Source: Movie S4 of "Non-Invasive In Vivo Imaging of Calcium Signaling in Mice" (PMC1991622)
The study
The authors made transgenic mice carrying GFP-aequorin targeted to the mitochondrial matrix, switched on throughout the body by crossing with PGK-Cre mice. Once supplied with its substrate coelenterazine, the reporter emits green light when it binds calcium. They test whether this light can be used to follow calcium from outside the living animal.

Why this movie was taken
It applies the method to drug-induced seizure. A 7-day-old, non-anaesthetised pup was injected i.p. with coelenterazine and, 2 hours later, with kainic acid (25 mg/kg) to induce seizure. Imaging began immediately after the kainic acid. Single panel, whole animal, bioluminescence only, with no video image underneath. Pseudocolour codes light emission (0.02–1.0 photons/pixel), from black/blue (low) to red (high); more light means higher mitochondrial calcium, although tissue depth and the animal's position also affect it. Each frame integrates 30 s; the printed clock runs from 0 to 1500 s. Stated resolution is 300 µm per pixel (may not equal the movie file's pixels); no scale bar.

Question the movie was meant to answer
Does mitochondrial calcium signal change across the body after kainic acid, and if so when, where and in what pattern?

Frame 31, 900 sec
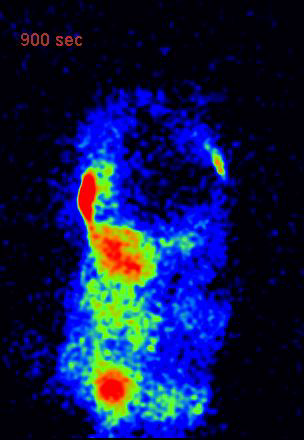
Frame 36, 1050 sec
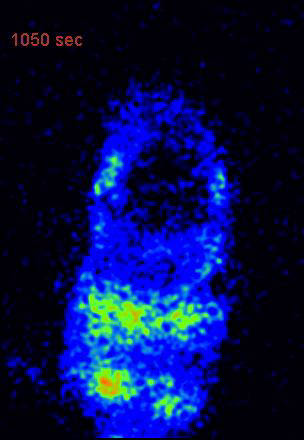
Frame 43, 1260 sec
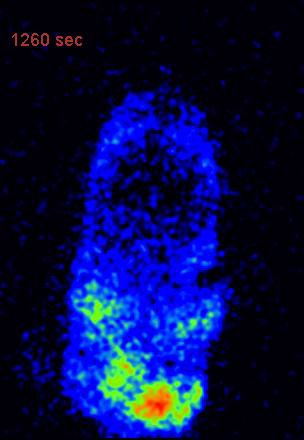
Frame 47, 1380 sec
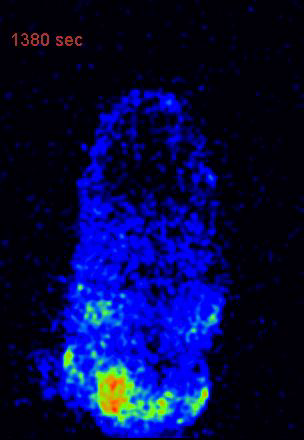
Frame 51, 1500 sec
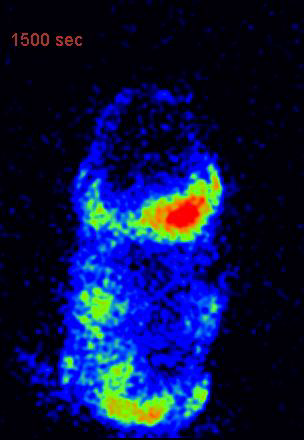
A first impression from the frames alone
Two fixed hindquarter hot spots take turns as the dominant source, then join. Seen: a compact focus on the first-leading forelimb side is strong at 900-960 s, weaker at 1020-1050 s and moderate at 1110 s. It is nearly absent at 1140 s and flares again at 1320-1350 s in almost the same place. A second site on the other side flares at 1110 s, leads at 1140 s and 1260 s, and is weak at 1320-1350 s. At 1410-1440 s the two join in a curved pelvic band. Established: opposing limb motor pools can alternate through reciprocal spinal inhibition, and kainate-type agonists can evoke locomotor-like rhythm in isolated neonatal rodent spinal cord, with a period of seconds. Inference: because each focus returns to one site, these look like two discrete sources that are switched on and off, not one source that drifts. Slow exchange of dominance between left and right hindlimb or pelvic pools is possible. The 30 s sums cannot show true alternation, and bladder, bowel or local exposure could supply one focus.

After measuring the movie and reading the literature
Two rump calcium spots flare out of step
In one baby mouse given a seizure-inducing drug, two glowing spots on either side of the rump brightened at different times and later shone together, possibly because the two hindlegs worked in separate bouts, but no test identified the tissue.

What could not be tested comes first. S4 has no video, EMG or dissection, so tissue and movement are unknown, and this is one animal. The test for true alternation came out against it.

The two rump spots are real. The image-left focus keeps nearly the same place from 870 to 1350 s, and the image-right focus, when bright, lies about 55 px away across the midline. The left leads in 14 of 24 frames, the right in 5, neither in 5; with a stricter margin the right leads in only 2. The lead passes from left to right and back once, at about 1110 and 1320 s, and both are bright from 1410 s. A dip between the merged peaks shows two sources, not one that drifts. The body's midline barely moves and does not predict the brighter side.

'Take turns' is too strong. The correlation is -0.38 from 870 s but about -0.1 from 1110 s; two independent slow signals would match the stronger value 13% of the time. Step-to-step changes are unrelated (0.06), and before 840 s the same regions rose together (0.93). What stands is that the rump sides are out of step late in the movie, whereas the forelimb edges over the same frames are in step (+0.69). The rump pair is lower than 99% of distance-matched pairs, but it was chosen after the fact.

The simplest inference is two hindlimbs working in separate bouts. Fig. 7A puts the left focus near a hindlimb root, and stimulated adult hindlimb muscle gives a compact focus. Infant rats given kainate scratch with either hindlimb independently, then move both, then show four-limb clonus (PMC6680393). Species and dose differ. Own-side edge correlations do not settle it: they are ordinary for the distance, and the left one drops to 0.36 with two more frames. Bladder, bowel or gonad could supply one focus. Neonatal cord rhythms of about 2-3 s would light both sides in a 30 s sum.

Fig. 7A shows the left focus without comment and, by visual matching, ends before the right-led phase; Fig. 7C follows mid-trunk. The one comparable movie, S5, does not repeat the pattern.

I conclude that this is an unreported detail of one animal, best read as one-sided hindlimb seizure activity of a known kind (about 60%). Infrared video with bilateral EMG at 1-2 s integration in several pups would decide.

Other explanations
1. Organised reciprocal exchange between left and right motor pools (about 7%). For: negative r, lowest 1% of distance-matched pairs. Against: p = 0.13, step changes r = 0.06, both-high in 5 and both-low in 5 of 24 frames, one exchange only; fictive locomotion cycles about every 2-3 s, so 30 s sums should light both sides.
2. One or both foci from bladder, bowel, gonad or leaked substrate (about 23%). For: no tissue identification; a near-midline rump source exists early (x 118-162, y 401-437 at 60 s); the authors cite kainate receptors in testis and gut system. Against: two paired off-midline sites.
3. Leg or body position changing what the camera sees (about 10% as main cause). For: no video, limbs can move inside the outline. Against: outline shift small and unrelated to left-minus-right.
4. One drifting source: rejected, two peaks coexist.
5. Saturation or repeated frames: rejected as the cause; saturation limits precision.

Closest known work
Nearest: PMC6680393 (opened). P10 rats, 1.5 mg/kg kainate; the behaviour scale includes scratching with either lower limb independently, bilateral movement, then four-limb clonus. Same: infant rodent, systemic kainate, one-sided then two-sided hindlimb activity. Differs: species, dose, no calcium imaging. Left as new: only that such a one-sided then joint pattern may be visible as mitochondrial calcium light in one mouse pup.
PMC1991622 (source, opened): same movie; stresses mid-trunk synchrony.
PMC8431663 (opened): neonatal cord alternates every 2-3 s and kainate (50 µM, 1 h) abolishes fictive locomotion; timescale differs.
PMC6862566 (opened): mitochondrial aequorin light follows trunk contractions in zebrafish embryos; no left-right exchange found in the passages read.
PMC3092744 (opened): aequorin imaging of injected cells or protein in mice; no seizures in the passages read.

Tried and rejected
Alternation: circular shift, AR(1) surrogates, ROI jitter and step-to-step changes do not establish it. Whole-body brightness as the cause of the negative r: partial r -0.24 and -0.35, little changed. One drifting source: rejected. Body sway: does not explain it. Saturation and repeated frames: not the cause. Own-side edge covariation as proof of limb origin: rejected, ordinary at that distance and fragile on the left. Repetition in S5: not found, though its flank pair was detected. Ten-search limit: nine used, no direct match.

